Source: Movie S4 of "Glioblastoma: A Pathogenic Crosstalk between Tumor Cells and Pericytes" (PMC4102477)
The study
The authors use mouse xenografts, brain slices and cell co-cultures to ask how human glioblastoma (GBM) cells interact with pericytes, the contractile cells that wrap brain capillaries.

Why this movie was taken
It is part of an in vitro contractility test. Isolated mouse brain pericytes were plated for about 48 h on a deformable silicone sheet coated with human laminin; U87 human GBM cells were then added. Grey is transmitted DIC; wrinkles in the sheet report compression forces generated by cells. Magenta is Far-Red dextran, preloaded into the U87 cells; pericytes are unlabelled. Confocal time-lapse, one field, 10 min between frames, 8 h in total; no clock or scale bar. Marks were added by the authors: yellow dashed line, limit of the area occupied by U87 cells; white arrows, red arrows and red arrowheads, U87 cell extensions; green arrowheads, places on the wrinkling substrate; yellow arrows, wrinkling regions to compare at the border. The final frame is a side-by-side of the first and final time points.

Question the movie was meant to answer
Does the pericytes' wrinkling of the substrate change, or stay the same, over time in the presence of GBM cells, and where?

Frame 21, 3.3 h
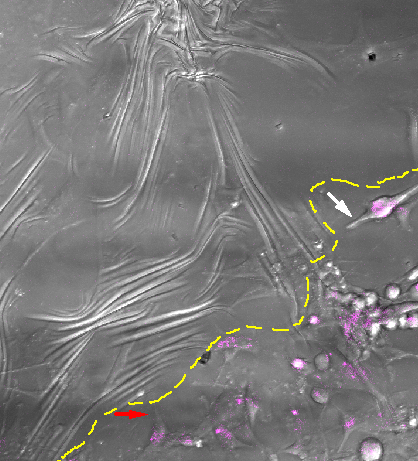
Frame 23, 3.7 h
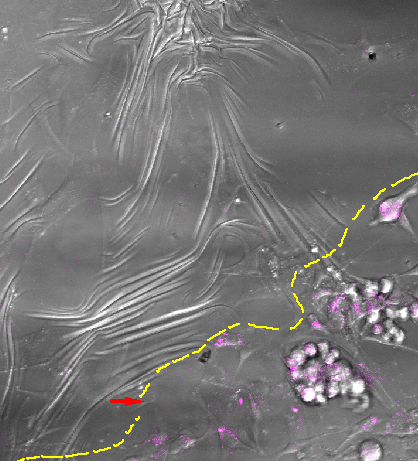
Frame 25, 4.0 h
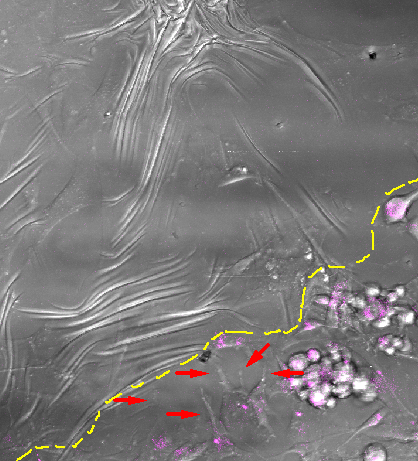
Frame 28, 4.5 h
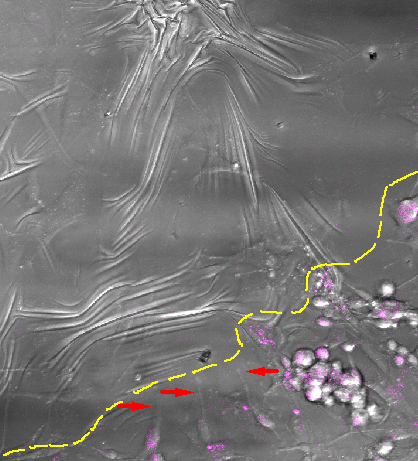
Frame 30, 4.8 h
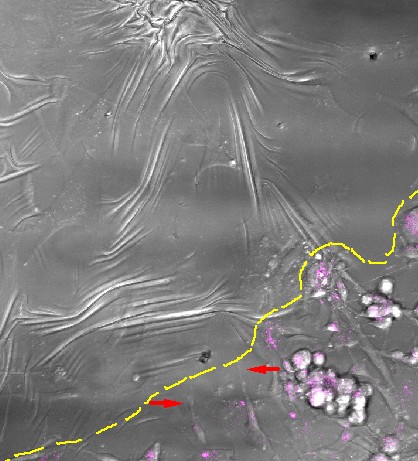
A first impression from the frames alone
Tension collapses within 10 minutes with recoil toward the node, then is largely rebuilt in about half an hour. Between 3.8 and 4.0 h the folds linking node, fan and border nearly all vanish and the compact unlabelled body shifts toward the node; a strong bundle is back by 4.5 h. Recoil toward the node indicates that node-side pull outlasted pull on the tumour/fan side. Loss across several connected folds at once suggests failure of a shared anchor (inference), rather than slow signalling-induced relaxation of each cell. It comes soon after dextran spread from the small U87 cell (3.5-3.7 h), although that is only a coincidence in time.

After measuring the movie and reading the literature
One pericyte attachment apparently lets go, seen once
In one ten-minute interval, seen once, a group of folds in the rubber sheet under brain pericytes vanished and a cell-borne spot jumped roughly toward the contraction centre, as if one attachment had let go; only some folds re-formed within half an hour, in a new arrangement.

What could not be tested comes first. The movie has no marker for adhesions, myosin or calcium and one frame per 10 min, so cause and mechanism stay inferred. The event was seen once; neither of two other independent wrinkling movies shows it in full.

Brain pericytes pull on a rubber sheet and the sheet folds. Between frames 24 and 25 the folds of a central fan vanish on five of five lines across it. They are the steepest local losses among 2848 tile/frame pairs. In the same step a compact unlabelled body moves 31 px; its other 19 steps never exceed 6.4 px. Three marks on the sheet stay within about a pixel, distant folds persist and sharpness is steady, so this is not drift or focus.

The first reader's description was too broad. The folds reaching the border remain: halved on the line nearest the node, slightly weaker on three others. The jump points 28 degrees off the node. Only the node-side bundle is rebuilt, the fan stays mostly slack, and the rebuilt bundle is lost again by frames 33-36.

The best reading is that one lower-left attachment of one stretched cell let go. Before the step the body sits at the apex of thin lines running down-left; afterwards a concave margin carries it, with flat sheet below. A shared anchor at the border is unlikely, because the border folds persisted. Passive rupture and active tail release look the same here, and the body's later creep fits active retraction.

Two results count against any special status. At frame 33 the bundle vanished abruptly while the body moved only 4.1 px, so loss does not need recoil. Pericytes alone also lose folds steeply in one 6.5-min step, with no large spot movement among the few spots tracked. Ordinary wrinkle cycling therefore remains a real rival. A tumour trigger has timing only: the authors' merging cell was about 140-165 px away.

The paper reports destabilised wrinkles, cycles of about 25/40 min and pericytes detaching. Its figures for this assay (Figs 2, 3, S2, S4, S9) do not show this step. The nearest known result is adhesion failure with sudden recoil in contractile cells on deformable fibres (PMC6414652). What remains new is only the setting: one case in a pericyte network beside tumour cells.

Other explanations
1. Active tail release or retraction during pericyte migration: about 0.25 (part of the 0.75 above). For: continued creep for about 100 min. Against: nothing decisive.

2. Local relaxation within ordinary wrinkle cycling: about 0.17. For: the paper gives a period of about 25/40 min; S3, pericytes alone, loses folds in one 6.5-min step with floor-corrected ratios 0.15-0.20, against 0.13-0.14 here; frame 33 shows loss without a jump. Against: the fan does not return within that period, and the body jumps.

3. Tumour signal, flectopodium retraction or the authors' merging event: about 0.06. For: timing only; S7 matches main frames 19-29 one to one. Against: the labelled merging cell is about 140-165 px from the body in frames 22-26, with no visible link. A long-range or unlabelled contact is not excluded.

4. Focus, drift or splice: <0.02.

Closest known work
Nearest mechanism, PMC6414652 (opened): contractile mesenchymal cells stretch deformable fibres, trailing adhesions fail, and sudden recoil shifts the cell ("slingshot" migration). Same: tension, sudden loss, jump. Differs: fibres with measured matrix recoil, many cells, drug tests; here one cell on a folding sheet, and no adhesion read-out.

Source PMC4102477 (opened): same movie; wrinkle destabilisation, cycling, and pericytes detaching. Does not describe this event in the passages read.

PMC10177553 (opened): review repeating the source's wrinkle claim; no such event in the passages read.

PMC3653915 (opened): cyclic myofibroblast contraction with calcium, a lead for rival 2; my word search found nothing on rupture or recoil.

PMC10881163 (abstract opening only): fibroblasts show irregular, abrupt retractions of a narrow trailing edge.

PMC9010416 (abstract only): wrinkle-based force method.

Left as new: only the setting, one such event in a pericyte fold network beside tumour cells.

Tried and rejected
- High-pass SD per region: misled by the authors' dashed line and arrows; replaced by masked ridge energy and line profiles.
- Tracking of the dark mark, dark grain and debris: low correlations, not used.
- Automatic search for spot jumps at the other fold losses (frames 19, 34, 41): returned many large moves (for example 10 of 16 at frame 34) in areas full of folds, probably matches to the wrong fold, so recoil there is undecided, not absent. At frame 33: 0 of 2 spots jumped. In frame 25 both tracked spots moved 31-35 px, which may be the same structure.
- Frames 2 and 48: field shifts of about 9 and 12 px, not used.
- Steepness compared with S3 depends on noise-floor correction (raw minimum 0.52, corrected 0.15), so only indicative.
- My earlier wording that the border folds hardly changed was too strong: nearest the node they halve.
- Physical size not given: the scale bars could not be transferred safely.

